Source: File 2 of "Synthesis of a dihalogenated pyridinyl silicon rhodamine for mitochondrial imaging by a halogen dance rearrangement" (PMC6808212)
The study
The authors make a near-infrared silicon rhodamine dye (dye 15), intended for imaging mitochondria in living human cells, and test its optical properties, its targeting and its effect on cells.

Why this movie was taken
It is part of the cytotoxicity test. Human U2OS osteosarcoma cells were given 1 µM dye 15 for 1 h, washed into dye-free medium and filmed in a holographic incubator microscope (HoloMonitor M4). The caption says dye-treated; the supplement's own movie numbering makes Movie S2 an untreated control, so the treatment is not certain. One panel, a tilted 3D view. No fluorescence is shown: colour gives height, from 0 µm (teal) through black, grey and white to 10 µm (red). 30 frames, 30 min apart, 14.5 h in total; no clock is printed. The scale bar at the top spans 300 µm; the view is in perspective.

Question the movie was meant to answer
How do the cells behave over these hours, and do they divide, how often and for how long?

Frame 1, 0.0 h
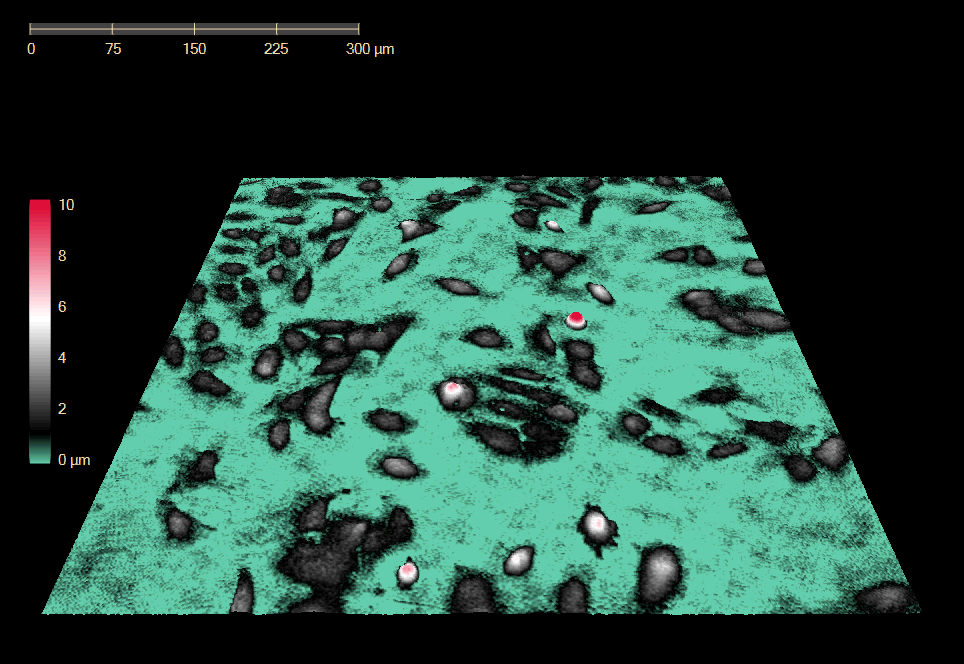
U2OS cells are adherent, migratory osteosarcoma cells. Integrin adhesions and actin stress fibres hold them spread between divisions, so the nucleus and surrounding cytoplasm form a low mound with thin lamellae around it. On entering mitosis, adherent cells generally dismantle most of these adhesions, stiffen their actomyosin cortex and swell slightly under osmotic pressure, becoming a tall sphere with room for the spindle; the daughters then respread. Height can therefore report division without a label, although here it is calculated from optical phase delay, so dense contents also raise it.

Dye 15 is meant to accumulate in mitochondria. If it impaired respiration or membrane potential, cells might stop moving, arrest, or round up and die. The movie tests for that, but whether these cells received dye is uncertain.

At the start the population is sparse and mostly in its spread, interphase-like state: most cells rise only about 2–4 µm, some solitary and spindle-shaped, others in loose islands with plenty of free substrate. A few are compact and much taller, including one reaching the 10 µm limit and another beside the central island. These are probably mitotic, but poorly attached or dying cells also round up; only division or respreading will distinguish them.

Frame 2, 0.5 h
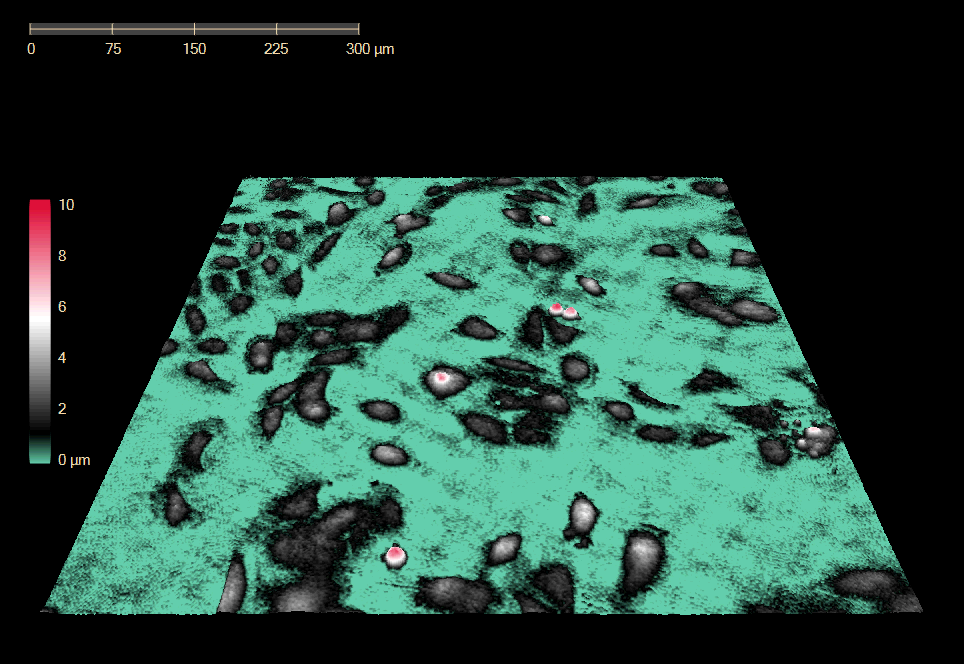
The tallest round cell has divided, confirming that it was mitotic: where one cell reached the 10 µm limit, two tall daughters now sit side by side, peaking at about 8–9 µm. Anaphase and furrowing therefore fell within this half-hour. In animal cells, the separating chromosomes' spindle directs RhoA to the equator, where an actomyosin ring cleaves the cell. The daughters are still round, so their adhesions have probably not yet rebuilt enough for spreading; a thin intercellular bridge could persist unseen.

A group of small round bodies has appeared on and beside a smooth low cell near the right edge; several lie separately on the substrate around it. The cell may have fragmented, since caspase-cleaved ROCK1 drives contraction and blebbing in apoptosis (PMC8087448). But the whole field also moved by roughly 10 µm at this step, so disturbed debris could equally have settled there. One frame cannot separate these or implicate the dye.

The round cell near the front remains tall and undivided. The tall cell beside the central island keeps a broad attached skirt around its peak, making mitosis less certain than I suggested.

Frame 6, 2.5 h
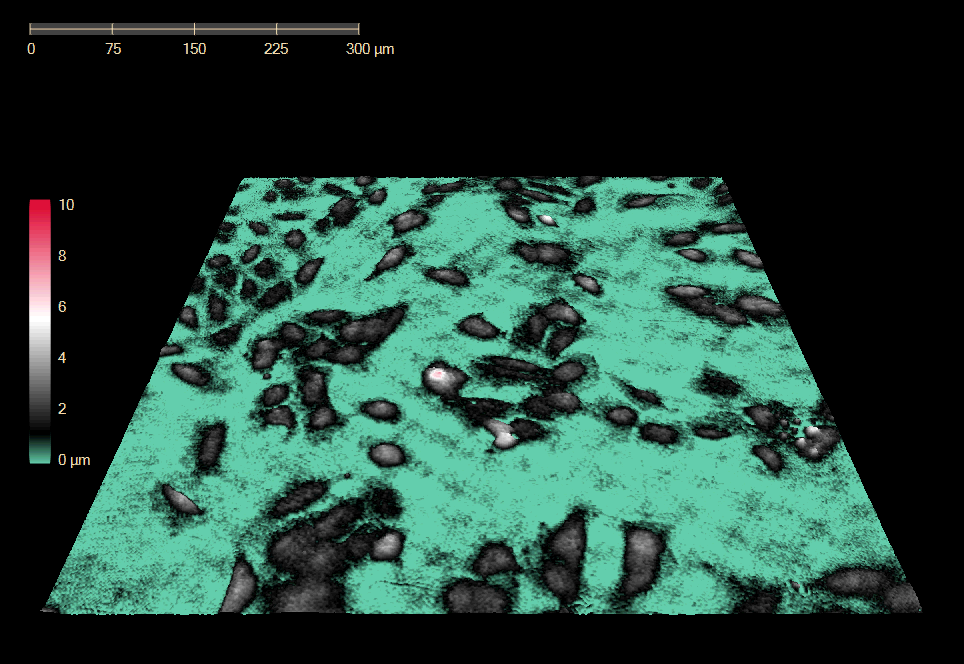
A second cell has gone through mitosis, this time with its entry visible. At the near edge of the central island, a low, spread cell retracted and rounded to about 6 µm by 1.5 h, reached the 10 µm limit at 2.0 h, and by 2.5 h had become two joined lobes of about 4–5 µm, most likely daughters already flattening. Rounding to division therefore took roughly 0.5–1.5 h, arguing against a prolonged spindle-checkpoint arrest in this cell.

The first daughters lost about half of their excess height within half an hour, the taller falling from about 9 to 6 µm, then spread more slowly to just under 4 µm by 2.5 h, probably as integrin adhesions and lamellipodia rebuilt.

The round front cell subsided against its neighbours without visibly dividing, so my mitotic reading was probably wrong; it may have been a newborn daughter or a reattaching cell. The skirted tall cell also remains undivided, further weakening mitosis there. The small bodies near the right edge have kept the same places for 2 h. Live blebs expand and retract within a minute or two (PMC4632591), so these are not active blebs but inert bodies, either settled debris or the remains of a cell.

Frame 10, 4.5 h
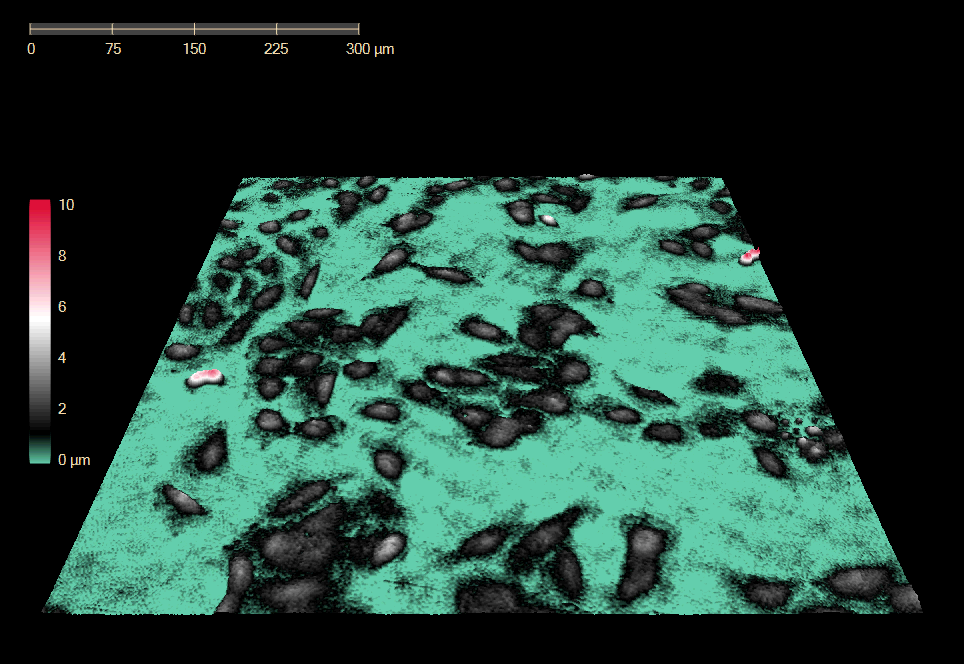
Several cells pass through mitosis in quick succession, so the population is cycling and satisfying its spindle checkpoint. Six low cells rounded up to near the 10 µm limit. Five became paired or two-lobed, including the pairs now at the left and right edges, while the sixth, near the right-hand island, flattened without clearly resolved daughters. Four of the five were round in only one frame, which puts rounding to cleavage under about 1 h; the left-edge cell was round in two, so 0.5–1.5 h. Chromosomes were therefore probably attached and separated promptly.

The daughters flatten fast: the pair in the upper central cluster fell from tall caps at 3.5 h to a low mass of about 2–3 µm by 4.5 h, consistent with cortical relaxation and readhesion. The skirted tall cell sank without rounding or cleaving and now resolves into low neighbouring cells, so it was probably overlapping cells or earlier daughters. Near the right edge, the smooth low cell mass parted between 4.0 and 4.5 h, one part moving to the edge while the small bodies stayed put, so smooth, mobile cell material survives there and is separate from the inert bodies. Without a matched control, none of this shows whether dye slows the cycle.

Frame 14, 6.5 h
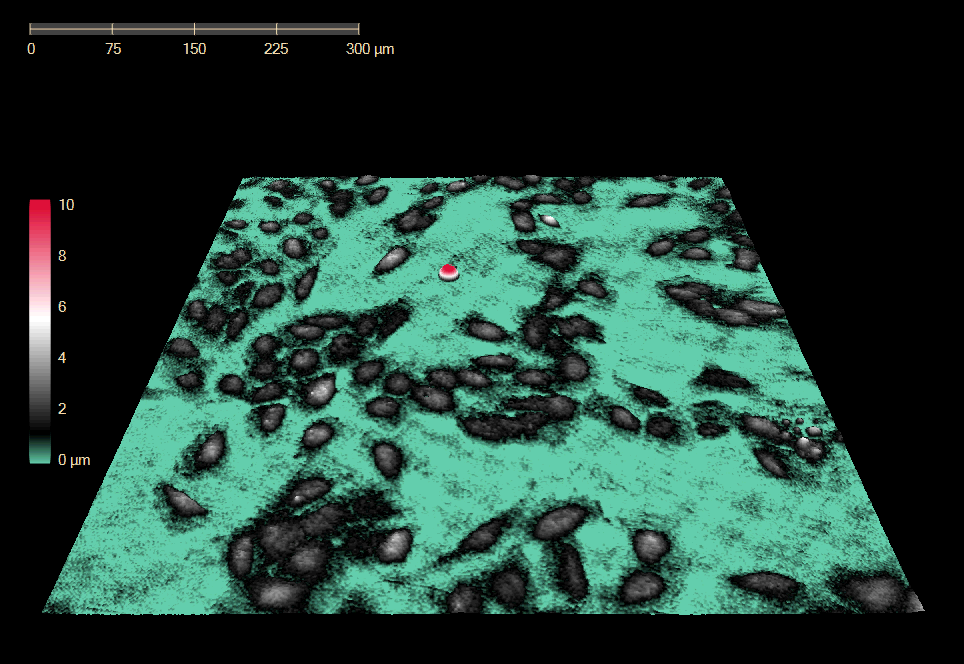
Mitotic entry continues, but one cell is now taking longer than most of its predecessors. The solitary spindle-shaped cell above the central islands was still low and elongated at 5.0 h. By 5.5 h it had pulled in its ends and risen to the 10 µm limit, and it remains a single sphere at 6.5 h. It has therefore been round for 1.0–1.5 h without visible cleavage. Its spindle checkpoint may still be holding back anaphase until every kinetochore attaches, but this is within the longest range seen so far, so it is not yet evidence of arrest.

A cell at the far edge, by contrast, was tall at 5.0 h, paired at 5.5 h and flattening by 6.0 h, so the delay is not general. The left-edge daughters flattened within half an hour and have since moved apart as two low cells, which confirms that division and suggests restored adhesion and motility. Near the right edge, the cell mass that parted has now all but left the field, leaving the largest of the inert bodies alone on open substrate, and a neighbouring low cell has spread up against others. No cell clearly dies in this interval.

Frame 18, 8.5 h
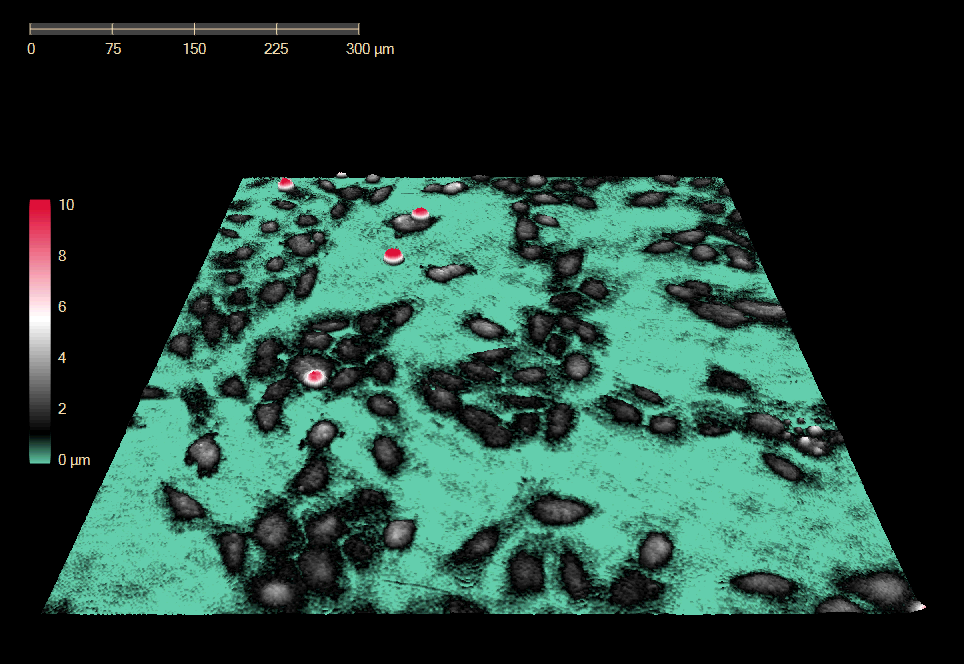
The cell I flagged as slow satisfied its checkpoint after all: by 7.0 h it had two lobes, and by 8.5 h it was a low, elongated pair. Rounding to cleavage took 1.0–2.0 h, so this was a delay, not an arrest. Two others, at the front left and in the upper left cluster, were low at 6.5 h, spherical at 7.0 h and paired at 7.5 h, under about 1 h each. Their daughters sank within the next half-hour as they probably rebuilt adhesions.

Entry continues. The neighbouring spindle-shaped cell had mostly pulled in by 7.5 h, with one trailing end still attached, then became a sphere. Another cell has just rounded up in the upper cluster, and one is tall at the far edge.

The new outlier is in the left central island, a full-sized sphere from 7.0 to 8.0 h. By 8.5 h its tall part covers little more than half the earlier area, about what one daughter covers elsewhere, beside a broad low cell. Division with one daughter already spread is therefore likely, though the low partner cannot be told from its neighbours; exit without cleavage remains possible.

A small compact cell near the far edge, about 6 µm tall since the start, sank below 4 µm by 8.5 h without dividing. Compactness alone therefore does not mark mitosis here.

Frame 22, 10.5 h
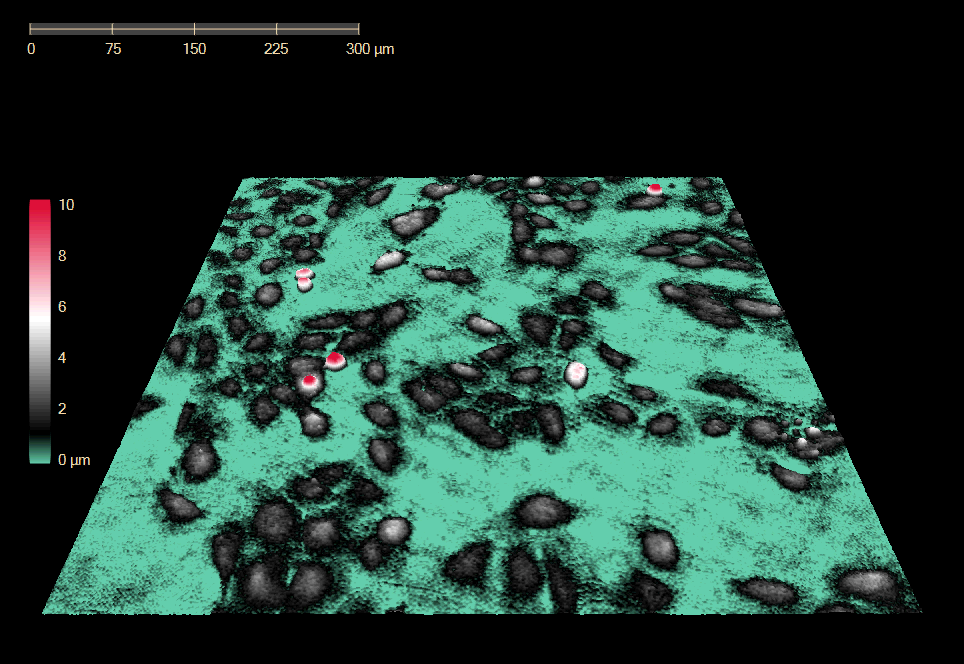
Most cells still pass promptly through mitosis. The outlier in the left central island remains tall, its peak fluctuating between about 9 and 10 µm, but only as a small cap: the area above 6 µm fell further, to less than half that of the original sphere. It is therefore better read as one daughter that is slow to readhere than as a mother cell held by its checkpoint. Its partner is not resolved among the low neighbours, so a cell shrinking or leaving mitosis without cleavage stays possible.

Five other cells divided clearly. In the front-left group, a low cell became a sphere at 9.0 h, two daughters at 9.5 h and a low pair by 10.0 h, so rounding to cleavage took under 1 h. The former spindle-shaped cell had two separate peaks at 9.0 h but became one continuous body of about 7–8 µm at 9.5 h and about 5 µm at 10.5 h, with almost no notch. Its daughters may be closely pressed together, or the furrow may have regressed, which would leave a binucleate cell. The slow cell nearby, by contrast, kept its notch and has nearly parted into two low cells.

New cells have rounded beside the outlier and at the far edge, while one right of centre is rising.

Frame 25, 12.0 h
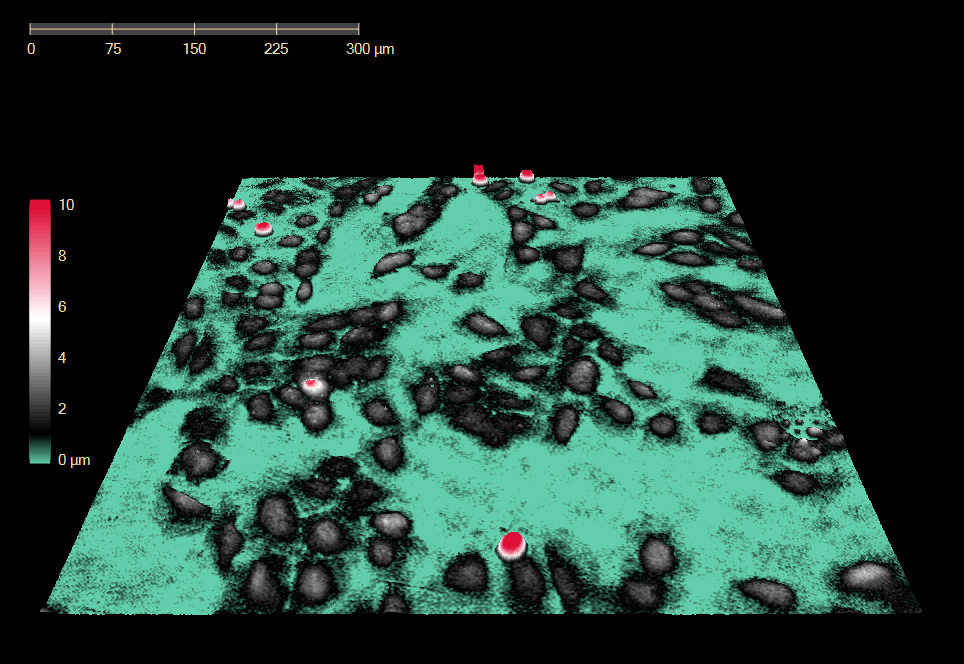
Mitosis stays brisk across the population, while the outlier in the left central island keeps a peak of about 9 µm. From 11.0 h that peak stands on a broad base about 4–6 µm tall, so the cell is no longer a free sphere but partly attached. This weakens a sustained mitotic checkpoint and favours a daughter that respread incompletely; height alone cannot exclude a damaged cell or overlap with a neighbour.

Its immediate neighbour divided normally: a sphere at 10.5 h, it was two tall daughters by 11.0 h and flat by 11.5 h. The outlier's behaviour is therefore probably intrinsic to the one cell rather than to its surroundings. The riser right of centre peaked at 11.0 h, was two low lobes by 11.5 h and kept flattening, probably as its daughters readhered. A cell in the upper left cluster went from low to sphere to a low pair within an hour, and pairs also formed at the far and left edges.

Entry continues: the large, spread front cell was still elongated at 11.5 h and is now a full sphere, so its adhesion disassembly and cortical rounding fitted within half an hour. The former spindle-shaped cell is still one elongated body with only a shallow dip in its middle, so neither apposed daughters nor furrow regression is excluded.

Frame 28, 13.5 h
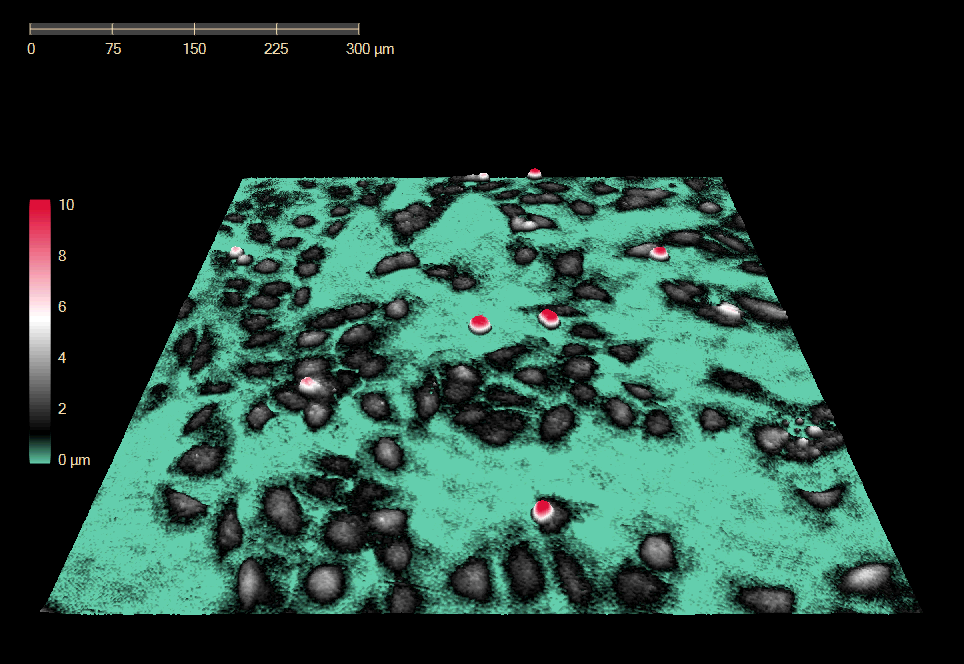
Mitotic entry continues: two neighbouring low cells above the central island, still spread at 13.0 h, have become full spheres, and another has rounded to their right. Adhesion disassembly and cortical rounding therefore again fit within half an hour.

Exit is also prompt elsewhere. An upper-central cell went from low at 12.0 h to a sphere at 12.5 h, paired daughters at 13.0 h and a sinking pair by 13.5 h; an upper-left cell also rounded and paired within an hour.

The large front cell is less typical. It gained a lower lobe between 12.5 and 13.0 h and now carries a tall cap beside a broad, low body. One daughter has probably readhered before its partner, perhaps after a tilted division, but unequal or abnormal cleavage remains possible. At the far edge, one cell has stayed round since 11.5 h, at least 2.0 h, the longest full-height rounding here, while its neighbour was round from 12.0 to 13.0 h and is now a low pair.

The outlier sank to about 7 µm at 12.5 h and rose again to about 8 µm, still on its broad base. Its cap-and-base form resembles the front cell's, which supports a poorly attached daughter, though damage is not excluded.

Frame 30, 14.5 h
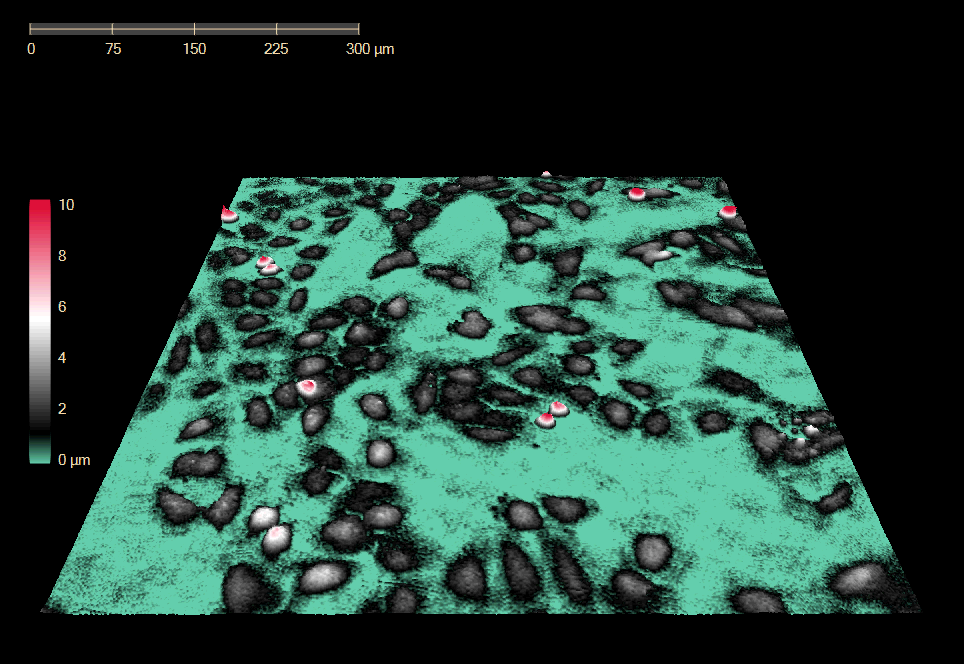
The population is still dividing at the end of the movie, and mitosis usually fits within an hour. A front-left cell, a cell at the right of the central island and an upper-left cell each became tall paired daughters by 14.5 h; the first two were still low at 13.5 h. New spheres at the far and left edges show that entry continues.

Of the two neighbouring spheres, the right one had two low lobes by 14.0 h. The left became a squarish cell with ragged, probably readhering corners, then a notched mound; closely apposed daughters or failed cytokinesis could explain it. The former spindle-shaped cell is a second candidate: its two peaks of 9.0 h have still not parted into separate cells.

The front cell's partners are now similar low cells, so my unequal-cleavage alternative looks unlikely: one daughter simply readhered later. The outlier sank to about 6 µm at 14.0 h, then regained a cap of nearly 10 µm, so its attachment is still unstable.

If these cells received dye, it did not block division over 14.5 h; without a matched control, subtler slowing cannot be excluded. I see no confirmed death. The small bodies near the right edge have hardly moved since they appeared, while low cells came and went around them, so they are inert debris or old remnants and do not show that the cell seen there at the start died.

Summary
U2OS cells alternate between adherent interphase and rounded mitosis. Focal adhesions and stress fibres hold interphase cells about 2–4 µm tall. In mitosis, adhesion loss, cortical actomyosin tension and osmotic swelling generally round the cell (PMC7423972), and here cells reached the 10 µm limit. After the spindle checkpoint is satisfied, chromosomes separate, an actomyosin ring cleaves the cell and the daughters readhere.

The population started sparse. One tall sphere had divided by 0.5 h and another cell by 2.5 h. From about 3 h, divisions became frequent and continued unsynchronised to 14.5 h, when new spheres and tall daughter pairs were still present. Daughters usually sank to about 4–6 µm within half an hour, and some moved apart, so adhesion and motility probably recovered. The area covered by cell bodies nearly doubled.

A few cells behaved differently. One in the left central island was a full sphere from 7.0 to 8.0 h, then a half-sized cap that later stood on a broad attached base. One at the far edge stayed round for at least 2 h. Small bodies that appeared near the right edge by 0.5 h kept their places while low cells moved around them. They are inert debris or remnants, and no death is confirmed.

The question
The movie answers this largely. The cells stay attached, move and divide: roughly 35 likely divisions over 14.5 h. Rounding to cleavage usually took under 1 h, with slower cells at 0.5–1.5 h and 1.0–2.0 h. The clearest frames are 0.0–0.5 h, 3.0–4.5 h, 9.0–10.0 h and 13.5–14.5 h.

The paper's other three movies look alike: cells stood above 8 µm for only one or two frames in 36 of 43 episodes here and in 42 of 49, 32 of 38 and 31 of 35 there. The supplement compares 494 untreated with 281 treated divisions and reports no cytotoxicity. If dye was present here, it did not block division. Frames 30 min apart give only ranges, and height cannot resolve mitotic stages. No cell was followed through two divisions, so cell-cycle length is unknown. Uncertain treatment leaves subtler effects open.

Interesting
1. The left central outlier stayed tall long after its neighbour had divided and flattened. The halved cap suggests one daughter that failed to readhere steadily; a damaged cell or exit without cleavage could also explain it. I am confident of the shrinkage, moderately of division. Rounding for several hours, up to about 8 h, also occurs in Files 4 and 5, whose captions call them controls, so it does not by itself point to dye. Labelled histone, tubulin and a caspase reporter, filmed every few minutes, would separate the causes.

2. Few cells divided before about 3 h. Washing or cooling might have briefly delayed mitotic entry, although small numbers could produce the same lull by chance. File 5, captioned control, also starts quietly, while File 3, captioned dye-treated, does not, so dye is an unlikely cause. My confidence is low. Replicate counts in dye-treated, mock-washed and undisturbed cells, with a FUCCI cell-cycle reporter, would test it.

3. Daughters varied in how they parted. The front cell's partners readhered at different times. The former spindle-shaped cell had two peaks at 9.0 h but was then one body to the end, and a sphere above the central island ended as a single notched mound. Tilted division could explain the first; close apposition or failed cytokinesis the others. I am moderately confident of the timing difference, but not of cytokinesis failure. Membrane, DNA and paxillin markers imaged in three dimensions would show spindle tilt, adhesion rebuilding and binucleation.

